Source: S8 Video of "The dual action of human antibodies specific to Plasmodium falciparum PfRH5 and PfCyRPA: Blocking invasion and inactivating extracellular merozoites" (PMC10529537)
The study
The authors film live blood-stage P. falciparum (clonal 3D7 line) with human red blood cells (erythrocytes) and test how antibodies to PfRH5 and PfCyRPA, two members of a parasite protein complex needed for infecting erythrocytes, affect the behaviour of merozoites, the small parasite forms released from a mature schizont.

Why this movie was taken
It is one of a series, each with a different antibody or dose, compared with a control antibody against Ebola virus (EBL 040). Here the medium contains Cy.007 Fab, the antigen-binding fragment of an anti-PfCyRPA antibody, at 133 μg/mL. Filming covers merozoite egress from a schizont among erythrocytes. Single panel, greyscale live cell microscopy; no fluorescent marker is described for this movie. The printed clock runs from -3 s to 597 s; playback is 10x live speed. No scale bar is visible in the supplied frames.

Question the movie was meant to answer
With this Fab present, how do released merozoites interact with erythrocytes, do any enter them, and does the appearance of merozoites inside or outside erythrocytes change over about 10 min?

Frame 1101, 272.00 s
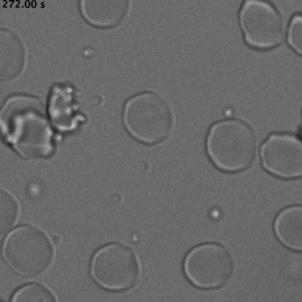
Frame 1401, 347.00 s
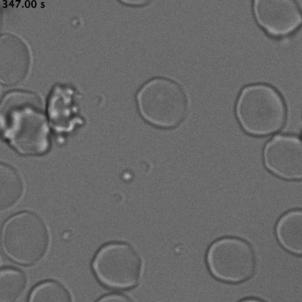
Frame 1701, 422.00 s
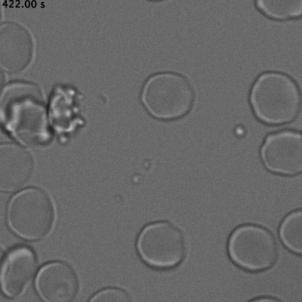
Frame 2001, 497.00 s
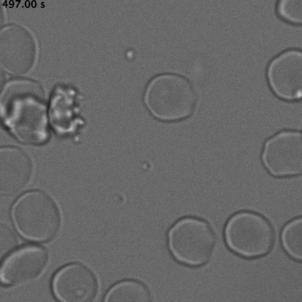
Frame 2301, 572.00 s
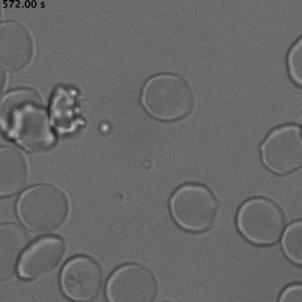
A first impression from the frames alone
An internal parasite repeatedly changes form while travelling with its host. The frames show a small body inside this erythrocyte that is dark and irregular at about 280-330 s, compact and pale at about 408-528 s, then dark and irregular or multi-barred from about 534 s to 597 s. It moves with the host throughout. Amoeboid shape change is established for ring-stage parasites. By inference this is probably a ring older than the filmed egress, because it is already irregular when first seen clearly. Entry outside the field under Cy.007 Fab cannot be excluded, and that would be a breakthrough invasion. The compact-to-branched switch takes seconds to tens of seconds, so this unlabelled movie may also allow ring shape dynamics to be measured.

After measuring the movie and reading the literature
Parasite changes appearance inside a passing blood cell
One red blood cell that drifts into the film carries a malaria parasite that looks irregular, then ring-like, then compact, then branched within five minutes, which fits the known restlessness of established ring-stage parasites, although its age and how much of the change is host rolling cannot be settled from this film.

Two things could not be tested: the parasite's age, because its host is off-screen before about 270 s, and its true three-dimensional shape, because there is one focal plane. What follows rests on one cell in one movie.

The body is real. Inside the tracked host the texture is well above four neighbouring erythrocytes (SD 3.33 against 1.69-1.95). Consecutive frames show a dark irregular body at 273-334 s, a gap while the image edge hides it, an arc or ring with a pale centre at about 390-475 s, a compact bright spot at 490-531 s, and a dark branched or barred body from about 532 s. The first reader's 'compact and pale' period is mostly a ring, and only one return to the irregular form is seen. The last switch takes a few seconds, while neighbour edges stay unchanged, so microscope focus did not cause it.

Is it shape change or turning? In the branched phase the mismatch between frames grows from 5.2 at 1.25 s to 10.2 at 10 s, against 3.5 to 5.5 in the compact phase and a flat 2.0-2.7 in three empty neighbours. That fits an actively changing body. Against it, the body's centre shifts across the host by about 0.4 of the host radius between the compact phase and the end. The host may therefore have rolled, and the ring, spot and bar views may partly be different sides of one cup. I give turning alone about 15%, and some contribution from it about 60%.

By eye, similar change appears in 3 of 5 other movies opened: bystander parasites in S9 and S7, both present before egress, and a new ring in S1. The measurement gives clear support only in S7, where an adjacent cell may interfere; S9 is weak and S1 is lost in noise.

An older ring is the simplest reading (about 90%). The paper's control averages sum to about 457 s from egress to the pre-ring and about 1,095 s to the continuously shape-changing complete ring (text), yet this body is irregular at 272 s. The paper counts no invasions at this Fab dose. Breakthrough entry from an unseen egress stays possible but unsupported (about 4%).

The paper does not mention this cell in the passages read, though it describes complete rings as continuously changing shape. A 2025 study states that rings interconvert between amoeboid and spherical forms, citing work from 2011 and 2013. Nothing is left as new. The practical lesson is that older rings can enter these films and should not be scored as escapes from the antibody.

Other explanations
1. Rigid cup or disc turning with a rolling host. For: the body's centre shifts from +0.21 r to -0.22 r across and after the switch, the host's pointed corner softens at about the same time, and parallel bars at 550-555 s could be edge-on views. Against: residual variance nearly doubles from 1.25 to 10 s in the branched phase, and spot number and layout change at 578-597 s while the host outline is nearly still. Neither excludes out-of-plane turning. Sole cause about 15%; contributor about 60%. 
2. Microscope focus. Against: four neighbours unchanged. Under 3%; axial movement of the parasite alone is not excluded. 
3. Breakthrough invasion under the Fab. Against: too advanced by 272 s for the filmed egress; zero Fab-133 invasions. An unseen earlier egress is possible. About 4%. 
4. Surface particle or host fold. Against: closed ring and branching body kept for over 200 s, unlike the roaming spot on the neighbour. About 2%.

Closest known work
PMC12116788 (EMBO Rep 2025; opened at matching passages): P. falciparum becomes amoeboid within minutes of invasion, has multiple motile limbs, and freely interconverts between amoeboid and spherical forms, credited there to Grüring 2011 and Riglar 2013. Same: round-amoeboid interconversion in a live erythrocyte. Differs: timed new invasions and 3D imaging; no Fab. Nothing of substance is left as new, only one more unlabelled example with rough timing.
PMC10529537 (source; opened): defines continuously shape-changing complete rings and their timing; not this cell.
Grüring 2011, Riglar 2013 and Sakaguchi 2016: not found by searches, not opened.

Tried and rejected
Span and area of thresholded body: span saturated at the mask diameter in every state (26.7-29.7 px), area did not fall in the compact phase (170 px against 198 and 223), empty neighbour 32-44 px; not used. Host ellipticity to test rolling: too noisy, 0.34-2.10 px. Early intensity values: host cut off by the image edge. S1 new ring: correlation no better than its empty neighbour at 10 s (0.47 each) and below it at 60 s, so only the pictures support it; S9: neighbour also declines. Compact and ring phases also change above the empty-cell level, so the contrast between phases is one of degree. Dwell-time statistics: too few cells. One PMC id tried was an unrelated paper.

